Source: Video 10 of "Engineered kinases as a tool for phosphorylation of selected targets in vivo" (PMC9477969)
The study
The authors fuse kinase domains to small binders of fluorescent proteins, aiming to direct a kinase to one tagged target in chosen tissues of living Drosophila embryos. Here the kinase domain of Rok, without its inhibitory C-terminal part, is fused to a GFP nanobody designed to be stable only when bound to GFP (N-Rok::dGBP1). The intended target is Sqh::GFP, the tagged myosin II regulatory light chain.

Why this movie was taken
To follow cell junctions in dorsal branches of the tracheal (respiratory) system of a Sqh::GFP embryo expressing N-Rok::dGBP1. The kniGal4 driver is active in dorsal and ventral branches, not the dorsal trunk. Video 9 is the control without the kinase. Dorsolateral view, projected confocal z-stacks. Top: merge of Sqh::GFP (green) and alpha-cat::mCherry (alpha-Catenin, cell junctions, red). Bottom: alpha-cat::mCherry alone (white). The alpha-cat::mCherry line also gives background signal in the epidermis. Frames every 5 min, printed clock 0 to 80 min; scale bar 10 µm.

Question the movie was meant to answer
When the engineered kinase is expressed in the branches, where is Sqh::GFP found over time, and what happens to the cell junctions and the branches?

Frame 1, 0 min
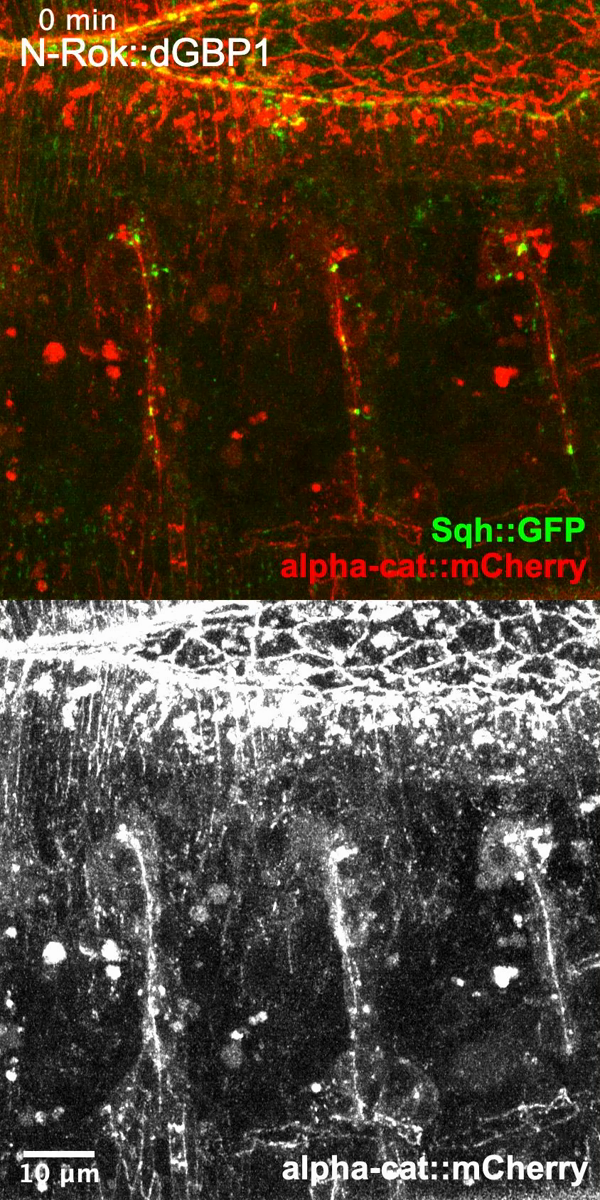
Three tracheal dorsal branches are extending from the dorsal trunk toward the dorsal midline. Normally, tip cells migrate toward FGF and pull on the stalk cells behind them. The stalk cells then intercalate, replacing many contacts between neighbours with junctions each cell makes with itself, so the tube lengthens and thins without cell division. Earlier work indicates that this does not need strong myosin II activity in the stalk itself. The experiment asks what happens when it is imposed: Rok normally phosphorylates Sqh, promoting myosin filament assembly and contractility, and the nanobody should bring the kinase domain to Sqh::GFP in the branch cells.

Dorsal closure is under way, with large amnioserosa cells still exposed and Sqh::GFP lining the epidermal leading edge, as expected of its actomyosin cable. The branches have already grown to roughly 40 µm, with alpha-Catenin forming nearly continuous narrow tracks along the stalks and broader patches near the tips, so junctions are largely intact. Sqh::GFP in the branches is concentrated in discrete foci along these tracks and at the tips. Branches of the control embryo without the kinase lack such foci, and in the epidermis nanobody-directed Rok kinases cluster Sqh and raise phospho-Sqh (PMC12135000), so these are very probably kinase-driven myosin clusters. One frame cannot show whether the branches are still advancing.

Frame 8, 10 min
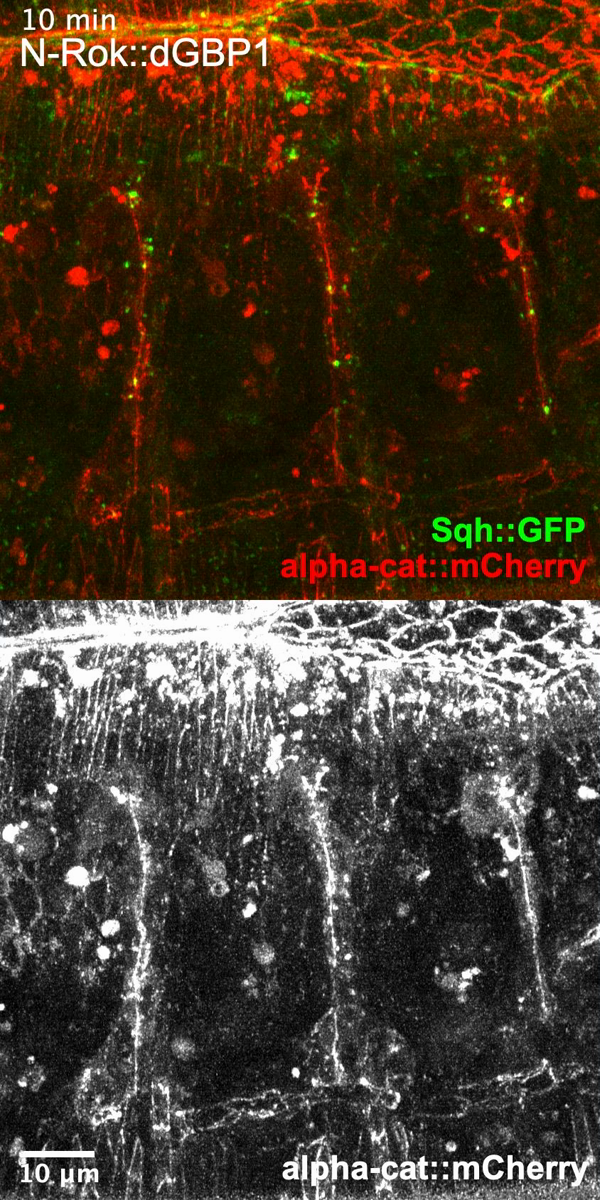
The middle branch is still elongating while Sqh::GFP stays clustered in its cells. Its tip junctions advance about 11-12 µm, of which the dorsal shift of the trunk supplies about 5 µm; the rest is the branch's own extension, mostly near the tip, where the junctions change from a compact hook to a small fork, probably as tip cells rearrange. The other two tips move about 6 µm, little more than the trunk, so they are mostly carried by the surrounding tissue. In the middle stalk, two alpha-Catenin lines that lay side by side between the upper and lower foci at 0 min become a single beaded line, probably as intercalating neighbours exchange shared junctions for self-contacts.

Discrete foci persist along all three stalks, including one at the lower end of the branch nearest the open amnioserosa, which has travelled with its stalk. Such persistence suggests stable myosin assemblies rather than brief contractile pulses, in line with kinase-driven filament assembly, though 5 min sampling could miss pulses. The alpha-Catenin tracks remain nearly continuous wherever they can be followed, so the clusters have not detectably broken adhesion.

Meanwhile the epidermal flanks zip together, lengthening the closed seam and leaving less amnioserosa exposed.

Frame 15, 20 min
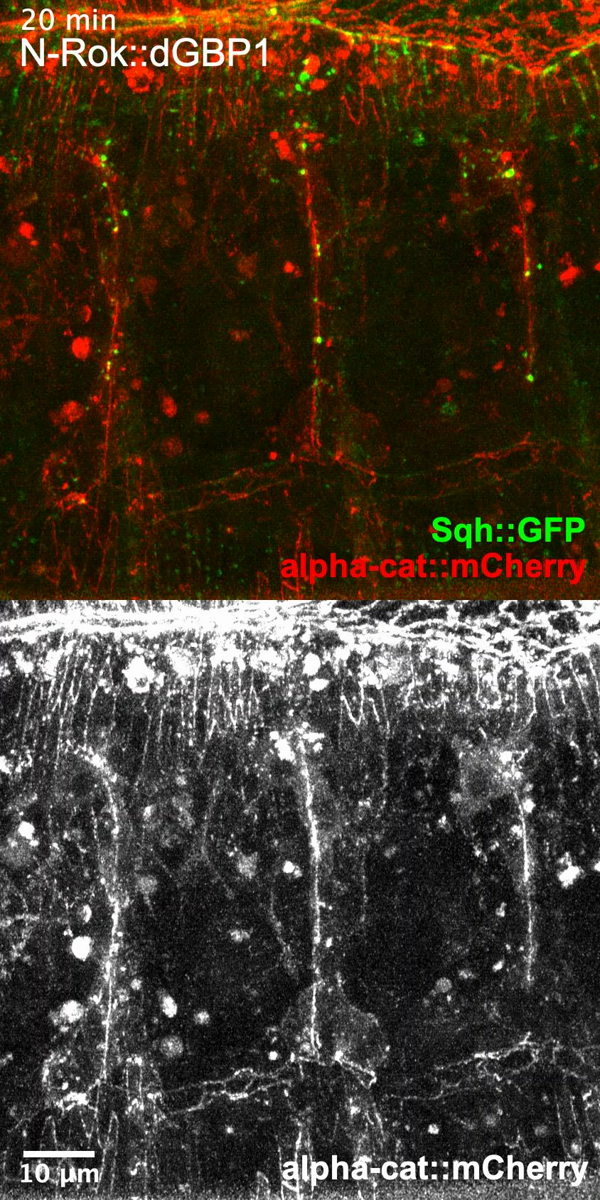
The stalk cells of the middle branch keep stretching despite their myosin clusters. The two main Sqh::GFP foci of that stalk move apart, from about 10.5 to 13 µm, and the length from the trunk to the focus behind the tip grows by roughly 2 µm. The tip region therefore advances about 6 µm, a little under 4 µm of it from the trunk's dorsal shift. Growth is spread within the stalk, as expected if tip pull draws out the cells behind; tissue movement may help. The right branch does not lengthen: its tip and basal foci stay about 29 µm apart. The middle and right stalks straighten and their alpha-Catenin tracks align into narrower lines, fitting stalks under tension. In the left branch, tip junctions open from a compact knot into a short beaded arc, perhaps a rearrangement of tip cells or only a change in focal depth.

Sqh::GFP foci keep their order along the stalks, including those low on the middle and right branches, which supports stable assemblies carried with the cells. The visible tracks remain essentially continuous, so any extra contractility has not torn adhesion.

The epidermis keeps zipping, advancing the closure point by about 6 µm and narrowing the exposed amnioserosa.

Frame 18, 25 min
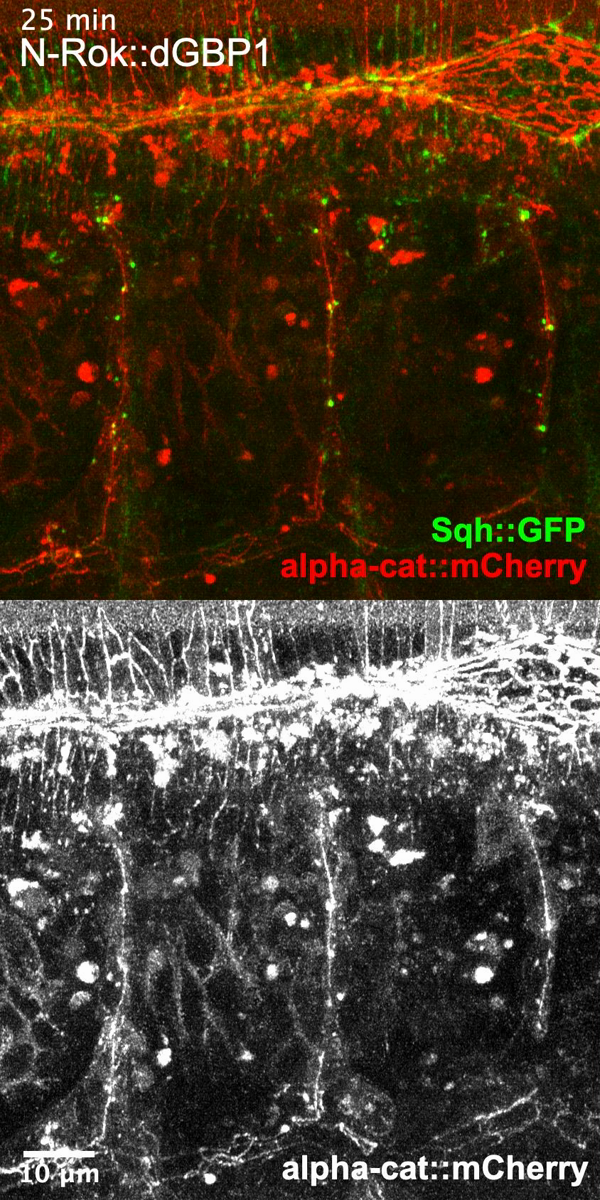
The stalk cells keep their junctions, with no sign of collapse, and elongation of the middle branch is slowing. The whole field drops abruptly by about 8-9 µm and the opposite epidermal flank comes into view, so the embryo or imaging field has probably shifted, perhaps with some roll. Because trunk, stalks and tips move together, this is not retraction. Middle-branch length from trunk to tip is almost unchanged, although its two main Sqh::GFP foci move about another 1 µm apart, to 14 µm, so the cells between them may still be stretching slightly.

Sqh::GFP remains concentrated in a few foci that keep their order. In the right branch the tip, mid-stalk and basal foci are especially distinct, strengthening the case for stable assemblies attached to the cells. alpha-Catenin thins and fades in the lower middle stalk, between the Sqh focus and the base; this could be early junction remodelling or focal depth, so it is not yet a break.

The left tip's arc is compact again, which gives no support to a lasting rearrangement of its cells. Epidermal zipping continues, with the closed seam longer relative to the branches.

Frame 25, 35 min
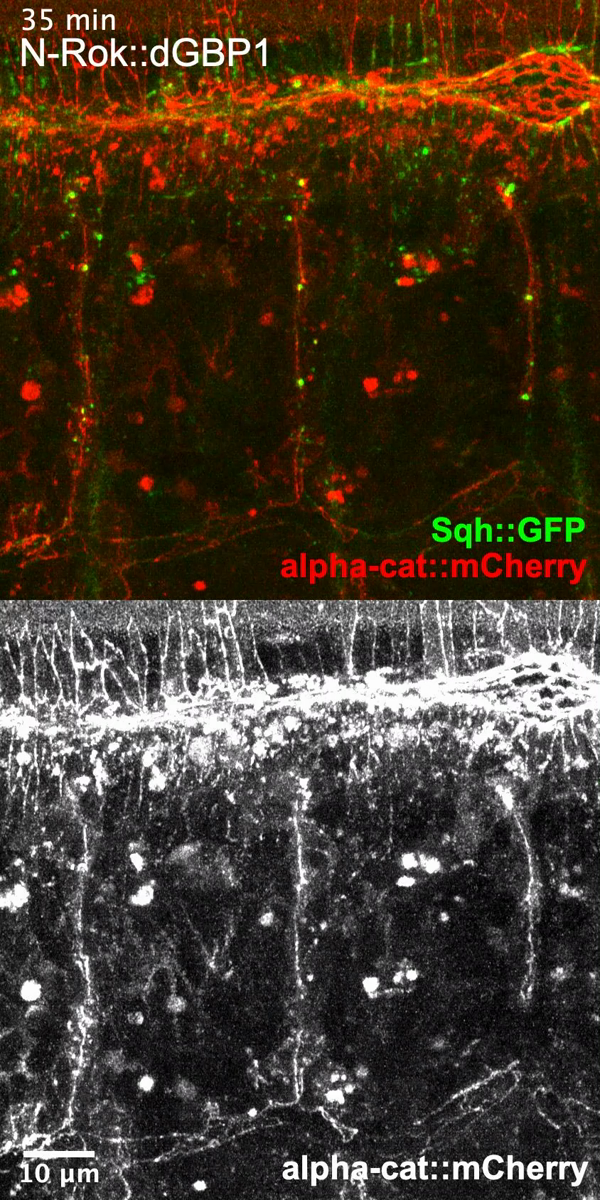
The branches keep their length and contacts as closure proceeds around them. The middle branch measures about 44 µm from trunk to tip. Its two stalk foci, about 14 µm apart at 30 min, are 13.5 µm apart now, and the three main foci of the right branch also keep nearly the same spacing. Elongation has therefore levelled off without clear shortening, and Sqh::GFP stays in assemblies that move with the cells. If these foci contract, the pull is probably balanced or too local to shorten the tube.

alpha-Catenin forms paired tracks along the last 5 µm or so of the middle branch, next to the trunk. Neighbours probably still share side-by-side junctions there, but in the control too the branch bases keep loops and extra junction outlines while the stalk above has one line, so this is no sign of a kinase-induced delay. Above the pair, up to the lower focus, the junction signal stays weak for several micrometres. The cells there keep a diffuse signal, so a thin or out-of-focus junction is likelier than a break.

Epidermal zipping advances over 10 µm relative to the branches, reducing the amnioserosa to a small lens. Tips and trunk move dorsally together by roughly 3 µm, so tissue movement explains this approach to the midline.

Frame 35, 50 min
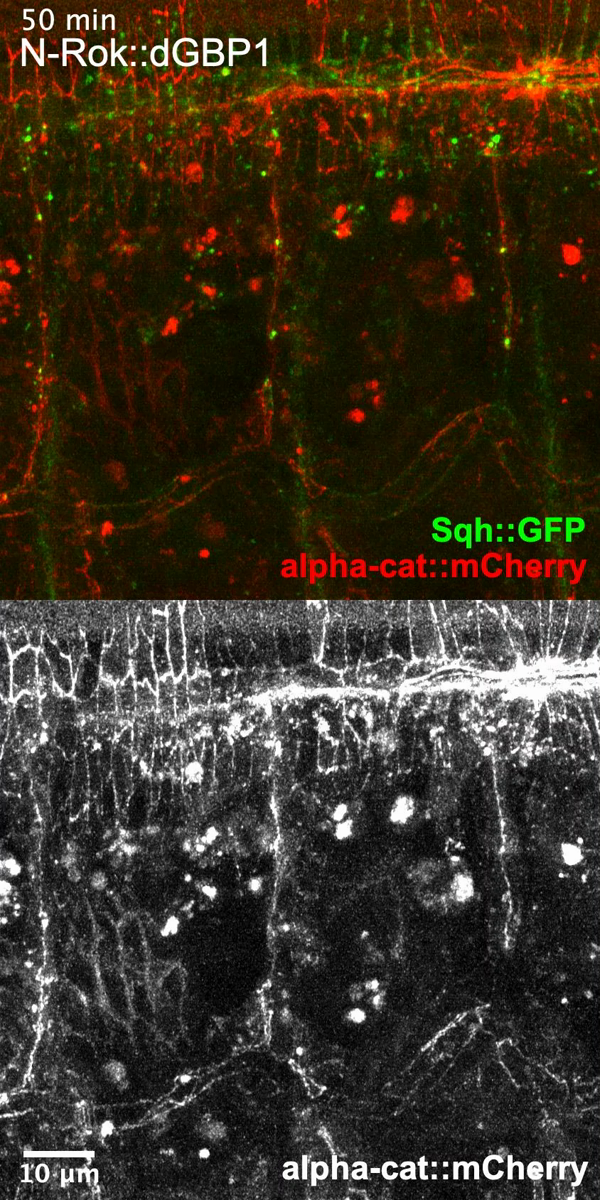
The epidermis finishes dorsal closure in view: the small amnioserosa lens narrows steadily, is little more than a pucker at 45 min, and by 50 min is a bright node in the seam. Leading-edge contraction and zipping probably drive this, together with amnioserosa cells constricting and sinking inward.

The tracheal branches move toward the midline without growing. Trunk and tips travel dorsally together by about 7 µm, roughly halving the middle tip's distance to the seam, while that branch stays near 43-44 µm long. In other embryos, trunk and epidermis move dorsally together because both adhere to a shared matrix, even when dorsal branches are missing (PMC13260368), so this carriage need not be pulled by the tips. The two main Sqh::GFP foci of the middle branch remain about 13 µm apart, and those of the right branch keep their spacing to within about 1-2 µm. Myosin therefore stays clustered for another 15 min with little or no shortening of the stalks.

The weak stretch of alpha-Catenin below the middle branch's lower focus persists to 45 min, but by 50 min a thin line crosses it to the paired tracks at the base. The junction was therefore probably never broken, only thin or out of focus. The right stalk's junctions cannot be followed below its basal focus; focal depth could explain that gap.

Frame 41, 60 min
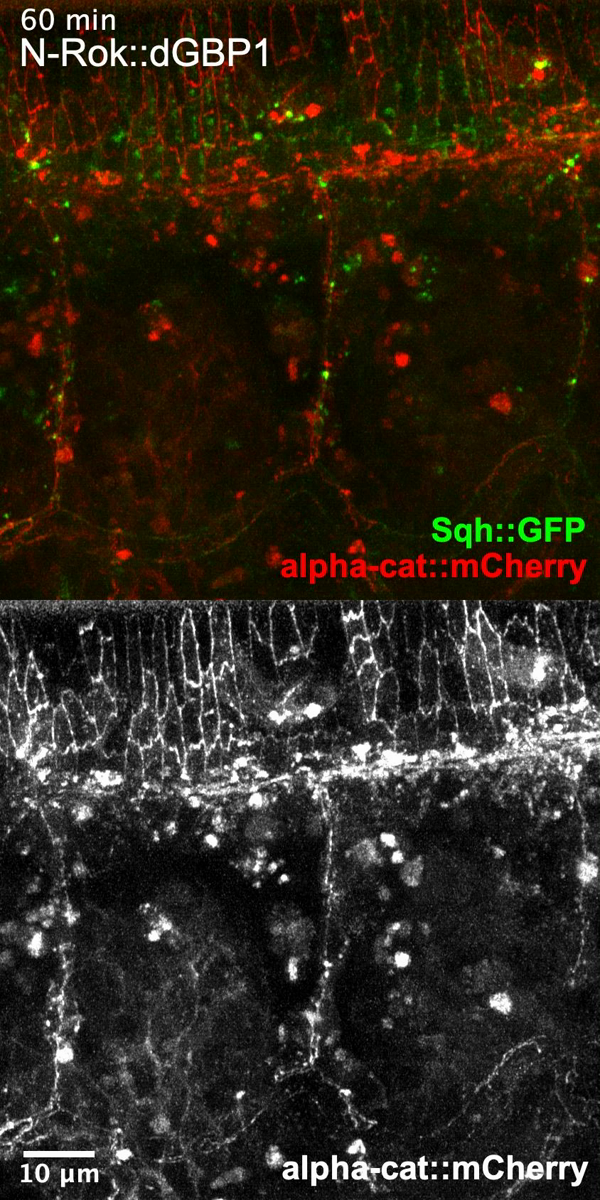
The two epidermal flanks have now joined along the whole visible seam. The bright closing node persists at 55 min but is gone by 60 min, leaving a narrower alpha-Catenin line with bright clumps, probably remnants of internalised amnioserosa. Sqh::GFP along the seam weakens more than alpha-Catenin does, consistent with the leading-edge cable disassembling once tension is no longer needed, though changed focal depth could contribute.

Between 55 and 60 min the embryo apparently rolls, because the seam moves much further than the dorsal trunk and the opposite flank becomes clear. The middle and right branch tips now lie almost at the midline, but some of this approach is projection. Across the seam from each, a compact patch of Sqh::GFP foci sits in a hazy cell body with alpha-Catenin, probably the partner branch's tip cells from the other side. The middle branch's foremost focus is still about 11 µm from its probable partner, so these tips have not met.

The middle branch appears 3-4 µm shorter, with most of the loss near its base. This fits foreshortening better than contraction, since its two Sqh::GFP foci remain about 13 µm apart. The stalk cells therefore still carry stable myosin clusters without clear elongation or collapse. Paired alpha-Catenin tracks, sharpest at 55 min, remain confined to the last few micrometres above the trunk.

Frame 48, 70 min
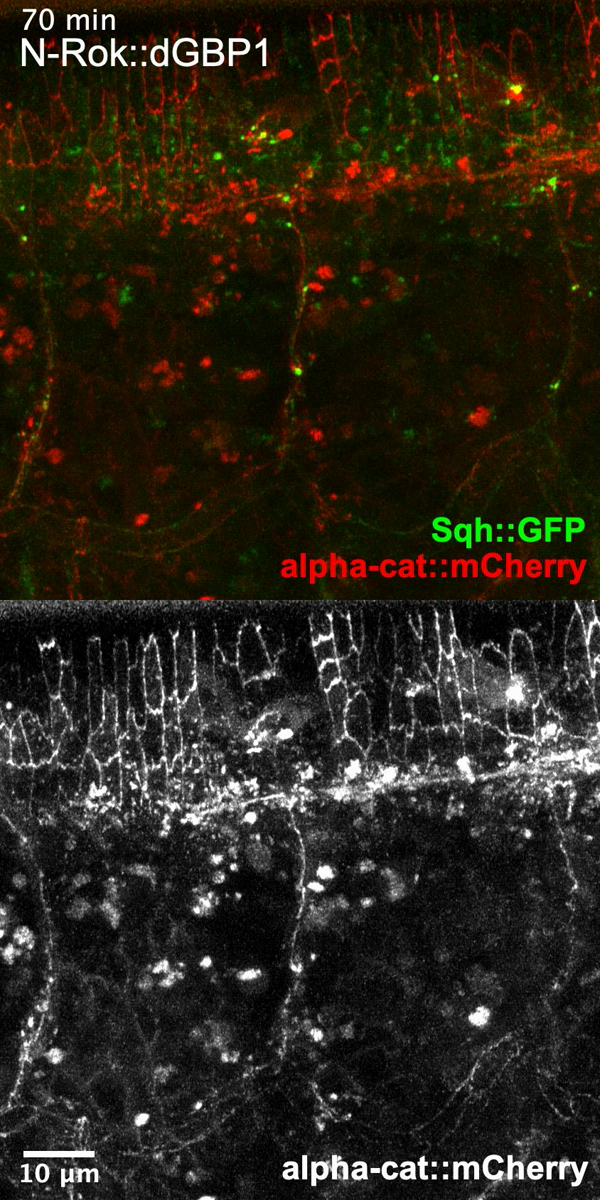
The stalk cells bend, and the stalks shorten slightly in projection without collapsing. The nearly straight middle branch begins to curve near its tip by 65 min and is bowed by 70 min, with curves in both neighbouring stalks too. Control stalks are curved at this stage as well, so bending does not need the kinase; a roughly 4 µm sideways drift and a slight approach of the seam toward the trunk probably bend flexible tubes held at both ends.

Sqh::GFP keeps its ordered foci, but the two main middle-stalk foci draw about 1 µm closer, to 11.5-12 µm, and the right branch's tip and basal foci come about 2 µm closer. The bow between the middle foci is too shallow to explain this, so the stalk itself may be contracting; tilt in depth would look similar.

Probable partner tip cells across the seam keep their own foci, now 9-10 µm from the middle tip's. alpha-Catenin forms a single thin line through the upper middle stalk, compatible with self-contacts, though close paired junctions may be unresolved. In the lower middle stalk the line is single for most of its length and paired only beside the trunk at 65 min; by 70 min it is faint and broken, perhaps from focal depth. The lower left stalk stays broader and beaded, so intercalation may be less complete there.

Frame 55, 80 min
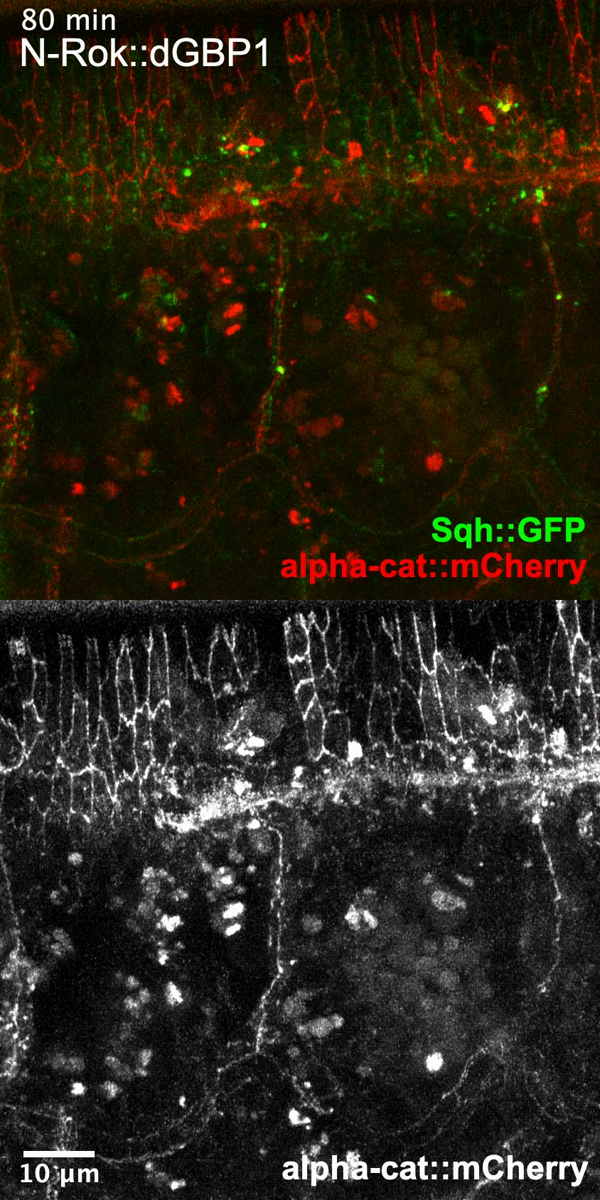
The stalk cells end the recording still joined, their tubes bent and slightly shorter but not collapsed. The middle stalk now straightens between its two Sqh::GFP foci, angles at the lower focus and hooks sharply at the tip beneath the seam. This reshaping accompanies another 2-4 µm sideways drift, so tissue movement still explains it well. The bend at a focus would also fit local contraction, but a control stalk bends similarly at an alpha-Catenin node that has no strong Sqh focus. The two foci are now about 11 µm apart; the right stalk's foci keep their order, and its tip and basal foci have come about 1 µm closer.

alpha-Catenin again runs as a mainly single line down the lower middle stalk to the trunk, so its faintness at 70 min was not a lasting break. Between the two foci, a broken second track now flanks the main line, perhaps a junction still shared by neighbours or one newly in focus.

The probable partner cells across the seam approach to about 8 µm from the middle tip's foremost focus and 13 µm from the right one's, so opposite tips converge but are not seen to join. Over 80 min, Sqh::GFP stays in persistent foci without visible rupture of adhesion, and the branches reach the midline region largely with the surrounding tissue. The control's branches lack such foci, which ties them to the kinase; its stalks have similar tracks, so a kinase effect on intercalation is not shown.

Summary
Tip cells normally pull tracheal dorsal branches toward the midline while stalk cells intercalate, exchanging shared junctions for self-contacts. Here N-Rok::dGBP1 should add Rok activity at Sqh::GFP in these cells. From 0 min, Sqh::GFP sits in discrete foci at the tips and along the alpha-Catenin tracks, and similar foci remain at 80 min. The middle branch still grows for about 30 min: the distance from the trunk to the focus behind its tip rises from about 36 to 41-42 µm, mostly by 20 min, and the two main stalk foci spread from about 10 to 14 µm. It then stops growing. Epidermal zipping closes the visible opening by 50-60 min, and the tips approach the seam largely with the surrounding tissue. Late in the movie the stalks bend. The same trunk-to-focus distance falls to about 35 µm at 60 min, mostly at an apparent roll, and to 32 µm at 80 min, while the two foci return to about 11 µm apart. Roll, tilt and bending probably explain part of this; real contraction is not excluded. Junctions remain attached throughout, and probable partner tip cells across the seam are still about 8 µm away from the middle tip at the end.

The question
The movie, read with its control, answers most of this. Sqh::GFP stays mainly in persistent foci along stalk junctions and at tips, best seen in the middle and right branches at 20, 35, 60 and 80 min. The middle stalk carries 3-5 bright foci at the times counted, whereas a control stalk (Video 9) has no more than its surrounding epidermal background, so the foci are very probably due to the kinase; related Rok fusions cluster Sqh and raise phospho-Sqh in the epidermis (PMC12135000). The junctions persist without visible rupture. Most of the middle stalk carries a single alpha-Catenin line, with paired tracks chiefly in the last 5 µm beside the trunk (35 and 55 min); control bases also keep loops and outlines, so intercalation does not look blocked, though the beaded lower left stalk may be less complete. The control bases lie out of view early, so the end of elongation cannot be compared. Opposite tips converge but are not seen to fuse by 80 min. All this rests on one embryo per condition.

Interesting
1. Neighbouring foci in the middle and right stalks sit roughly 10-15 µm apart, keep their order and spread as the middle stalk grows. They may mark one junctional site per cell, such as a cell end. The spacing is fairly certain, the interpretation a guess. Membrane labelling, phospho-Sqh staining and photobleaching would test location, activation and turnover.

2. The dorsal trunk rises into peaks at branch bases from about 35 min and stays so to 80 min, but is much flatter at 20 min; the control trunk is mostly flat at 60-80 min. In other embryos the trunk is carried dorsally without help from the branches, yet branches can pull it into waves when its adhesion to the epidermis is weakened (PMC13260368). Extra branch tension is therefore plausible but only moderately likely, given roll. Laser-cutting a stalk and measuring recoil, with and without kinase, would test it.

3. Both measured stalks shorten late: between 60 and 80 min the main middle foci come about 1.5 µm closer and the right branch's tip and basal foci about 3 µm closer, while a control branch stays near 42-43 µm. This could be slow contraction by the clusters once tip pull ends, but tilt in depth is a serious alternative. Measuring stalk length in three dimensions, with a kinase-dead binder, would separate them. The bend at the lower focus is weaker evidence, since control stalks bend too.

